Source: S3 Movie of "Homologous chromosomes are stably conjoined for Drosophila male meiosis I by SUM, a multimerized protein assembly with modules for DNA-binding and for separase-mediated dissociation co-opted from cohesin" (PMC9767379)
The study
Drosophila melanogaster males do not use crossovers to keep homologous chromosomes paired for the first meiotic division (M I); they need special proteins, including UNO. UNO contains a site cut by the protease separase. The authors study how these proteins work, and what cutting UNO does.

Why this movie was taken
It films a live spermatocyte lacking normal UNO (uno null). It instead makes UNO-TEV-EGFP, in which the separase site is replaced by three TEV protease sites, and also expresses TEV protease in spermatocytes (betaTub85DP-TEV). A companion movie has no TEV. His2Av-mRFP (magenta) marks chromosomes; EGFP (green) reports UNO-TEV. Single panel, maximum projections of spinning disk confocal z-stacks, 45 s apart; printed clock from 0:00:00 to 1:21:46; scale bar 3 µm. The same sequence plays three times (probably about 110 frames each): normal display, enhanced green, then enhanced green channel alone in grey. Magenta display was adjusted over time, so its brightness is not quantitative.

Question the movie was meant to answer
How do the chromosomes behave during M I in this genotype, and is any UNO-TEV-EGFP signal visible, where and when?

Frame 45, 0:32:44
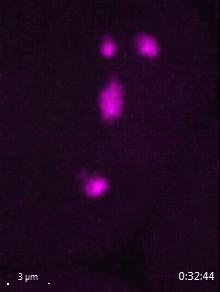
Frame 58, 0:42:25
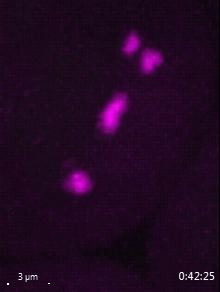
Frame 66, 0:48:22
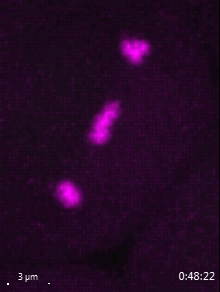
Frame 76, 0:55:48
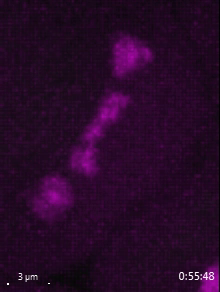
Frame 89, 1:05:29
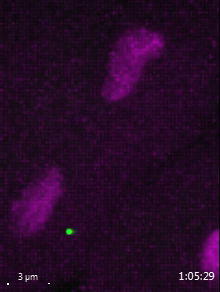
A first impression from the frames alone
Chromatin without visible UNO stays between the poles, then splits off-centre and stretches over about 10 min like a tethered bivalent. Frames: the central body keeps its mid-spindle position and axial alignment from about 0:32. It shows a shallow waist near 0:46, divides into two unequal parts by about 0:52, and stretches to about 6.5 µm. It parts only near 0:58, leaving a tapered tail on the upper half. No EGFP focus marks it in either enhanced display. Known: univalents in conjunction mutants can bi-orient or be merotelic, and then lag. Inference: the equator-holding and late bridge expected of a bivalent can apparently arise without detectable UNO-TEV. The candidates are sister kinetochores pulled apart, one merotelic chromosome, two overlapping univalents, or entangled chromatids. The unequal halves and slow thinning make residual DNA entanglement (catenation) an alternative worth testing.

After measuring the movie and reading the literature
One chromosome pair probably survived the TEV cut
In the one fly sperm-precursor cell filmed with the pairing glue cut, a large body with about the mass of a whole autosome pair held the middle of the spindle and split toward both poles, which looks like one pair that stayed joined, although its identity was not tested.

First, what is missing: this is one event in one cell, with no centromere or locus tags, no linear intensities and no second cell of the genotype. Chromosome identity and the link itself are untested.

UNO-TEV should be cut before meiosis I here, so pairs should fall apart into univalents. Most of the chromatin does separate, but one large body behaves differently. It sits between the polar groups from about 0:30, is elongated along the spindle, lengthens from 0:42, narrows at 0:46-0:49, stretches quickly from 0:50 and parts at 0:58:47, one piece joining each pole.

Three details matter. A bright compact body is already there at 0:03, although others overlap it at times. It holds 0.39-0.44 of the chromatin signal, while the two other large bodies hold 0.21 and 0.24; autosomal bivalents in the no-TEV cell hold 0.36-0.48. The pieces look unequal at first (0.28 and 0.16), because the waist is off-centre, but are near equal at parting (0.22 and 0.22, or 0.23 and 0.19-0.22). The simplest reading is a surviving autosomal bivalent, at about 55%.

Measurements against it: the early slow lengthening makes the whole process 12-16 min, though the rapid phase (~8 min) is near the ~7 min of the control (whole chromatin mass). X and Y cannot be placed, so the body could hold extra or different chromosomes. Separase-resistant UNO-TEV left a bridge lasting over 30 min in S2, while this link parted. Superimposed bi-oriented univalents, known to split sister kinetochores and lag, would also give near-equal pieces and stay at about 25%.

'Without UNO' is not shown. No EGFP focus persists, but chromatin masks scored slightly above shifted ones, and the detector is only moderately sensitive: it finds the S4 XY dot against a noisy background. Autosomes carry about 25-100-fold less UNO than XY.

The paper shows this same cell in Fig 7D, with the waist and the tapered tail, and describes random univalent segregation without telophase bridges. Its Fig 7E also scores a few TEV cells without premature univalents. The nearest known result is in tef mutants, where 4 of 7 tracked cells kept a normally behaving autosomal bivalent with conjunction protein below detection. What remains new is only that one TEV-treated cell may do the same. The value is a caution about the example cell, not a new mechanism.

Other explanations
1. Two superimposed bi-oriented univalents whose sister kinetochores split at anaphase (about 25%). For: about 30% of mnm univalents (n = 224 in 28 cells) are class I, stay equatorial, split kinetochores and lag severely (PMC5957430); the slow early lengthening and severe delay fit. It also predicts near-equal pieces. Against: they would have to coincide from soon after NEBD; no double outline was resolved, but projections could hide one.
2. Two or three univalents overlapping or entangled, one going to each pole (about 12%). For: small bodies overlapped the large one at 0:12-0:27 and one re-emerged; the off-centre waist. Against: near-equal pieces, long stable holding.
3. Homolog DNA entanglement: a variant of the best explanation, not separable here. Slow thinning is not evidence for it, since S4 bivalents also thin while parting.
4. One merotelic chromosome or one sister pair (about 5%). Against: about twice the signal of each other large body. This rests on display-scaled intensity.
5. Imaging artefact (<2%). Dimming from frame 71 reflects decondensation and display change; fractions are within-frame.

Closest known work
PMC9612826 (passages opened): nearest. In tef mutants an autosomal bivalent behaved normally in 4 of 7 tracked cells while others fell apart; residual autosomal SUM was postulated but below detection. Same: mixed cell, one apparently surviving pair, no visible conjunction protein. Differs: tef mutation, centromeres tracked. Left as new: only that one TEV-cleaved cell may do the same.
PMC5957430 (passages opened): equatorial mnm univalents, class I (split kinetochores, lag) and class II (inferred merotelic). Differs: single univalents with centromere tags.
PMC6538143 (passages opened): mnm(l) cells mixing prematurely split and normal bivalents. Differs: late MNM expression.
PMC7529252 (passages opened): normal bivalents first stretch slowly for 1-2 min, read as residual linkage; weak autosomal UNO dots.
PMC9767379 (source, passages opened): same cell in Fig 7D.
PMC2562520 (title and opening only): anaphase I bridges in Cap-H2 mutants.

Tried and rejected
Unequal final division: rejected as stated (0.22/0.22 or 0.23/0.19-0.22). Unusually slow rapid phase: not supported (~8 vs ~7 min), but the earlier slow phase is longer than in S4. Single chromosome: made unlikely by mass. Frame-260 EGFP peak: one frame only. Comparing EGFP z between S3 and S2: dropped, as gains differ and XY saturates S2. Assigning chromosome identity from signal fractions: dropped, because only four bodies are resolved, X and Y are not placed, and projections under-read thick bodies.

